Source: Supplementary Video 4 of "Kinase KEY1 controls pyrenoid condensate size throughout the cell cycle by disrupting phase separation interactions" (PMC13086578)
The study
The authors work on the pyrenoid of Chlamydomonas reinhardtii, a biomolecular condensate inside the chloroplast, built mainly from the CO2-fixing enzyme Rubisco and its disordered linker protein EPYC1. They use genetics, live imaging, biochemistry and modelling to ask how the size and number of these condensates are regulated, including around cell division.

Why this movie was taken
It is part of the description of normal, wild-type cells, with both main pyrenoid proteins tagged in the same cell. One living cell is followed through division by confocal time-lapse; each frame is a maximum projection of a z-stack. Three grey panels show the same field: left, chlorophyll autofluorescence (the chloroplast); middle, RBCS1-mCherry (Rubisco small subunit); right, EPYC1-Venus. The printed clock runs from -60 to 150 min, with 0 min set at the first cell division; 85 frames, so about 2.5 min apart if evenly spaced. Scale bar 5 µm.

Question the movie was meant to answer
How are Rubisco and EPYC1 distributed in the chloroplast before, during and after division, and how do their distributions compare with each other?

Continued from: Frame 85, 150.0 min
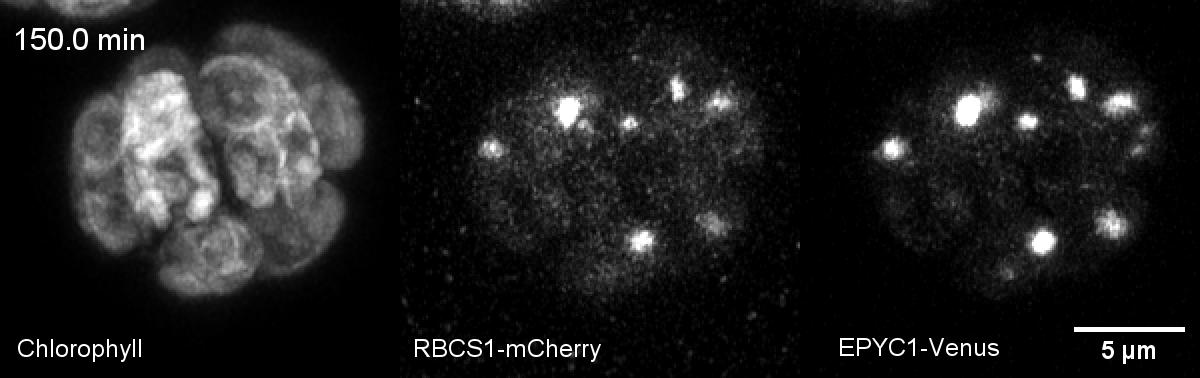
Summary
Multivalent EPYC1 is known to bind Rubisco into a liquid-like pyrenoid matrix, and this cell appears to switch that cohesion off and on as it divides. At -60 min one saturated pyrenoid about 3 µm wide holds most visible Rubisco and EPYC1. It shrinks from about -55 min and is nearly gone by -35 min, releasing both into the stroma, then recondenses from -25 min as two large bodies and scattered puncta. A dimmer chloroplast crescent behind a sharp edge from about -17.5 min may be the first partition. A second dissolution, clear by 2.5–5 min, is followed by partial recondensation into small condensates by 25 min. A third leaves both proteins mostly diffuse at 50–57.5 min, and some thirty condensates form by 67.5 min. Meanwhile the chloroplast is partitioned into roughly eight lobes. The condensates then coarsen, by ripening and probably some fusion, into about seven main bodies that persist to 150 min. Weakened and restored EPYC1–Rubisco binding would explain the cycles but is not shown. From other work, the kinase KEY1 phosphorylates EPYC1, and very high phosphorylation dissolves the matrix (PMC13419457); in this study's other movies, a key1 mutant keeps its condensates through division. Elsewhere, most daughter chloroplasts inherit matrix by fission (PMC10473226); no fission is seen here.

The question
The movie answers this clearly for overall distribution, partly for detail. Before division, both proteins occupy one pyrenoid with weak stromal signal (-60 min). Around division they disperse and recondense together: mostly diffuse at -32.5 to -27.5, 7.5–15 and 50–57.5 min; shared condensates at -20, 25 and 67.5 min. Afterwards both remain in about seven main bodies (80–150 min). They therefore largely co-distribute: most EPYC1 puncta contain RBCS1 even when newly formed. The exceptions are a few EPYC1 puncta with faint RBCS1 and one central RBCS1-only site. Saturation, noise and bleaching prevent reliable dense-to-dilute ratios or a secure order of assembly. Projection prevents pairing every condensate with a daughter, so daughter number and one pyrenoid each remain unproven.

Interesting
1. The matrix dissolves three times, roughly 40 min apart, then stops; new chloroplast boundaries or clefts become visible during or after each dispersal. Spindles of successive divisions form 37 ± 3 and 41 ± 5 min apart in other cells (PMC9448001), so a cell-cycle signal could control cohesion. I am confident of the recurrence in this cell, not of its cause. Test with mitotic and cytokinesis markers, cell-cycle kinase inhibition and phosphosite mutants of EPYC1.

2. Final coarsening is uneven. A lower body appears to fuse and round by 77.5 min, and on the left one droplet more than doubles in area from 85 to 107.5 min while its separate neighbour fades, as in ripening; yet lumpy or unequal bodies persist to 150 min. Separate stromata or thylakoid constraints could arrest ripening. Moderate confidence. Test with a chloroplast-envelope marker, unprojected three-dimensional imaging and photobleaching of one body to measure exchange.

3. Some RBCS1 spots lack a clear EPYC1 partner. About twenty, half with faint EPYC1 signal, vanish by -57.5 min and are probably bleached autofluorescence. A separate RBCS1-only spot recurs in one central area from 17.5 min and sits beside the largest body from 82.5 to 150 min, so it resists bleaching; it could be a Rubisco assembly site, an mCherry aggregate or another fluorescent body, and may not be one object throughout. I am confident it recurs, not what it is. Test with untagged cells, swapped fluorophores and Rubisco large-subunit or assembly-chaperone labelling.

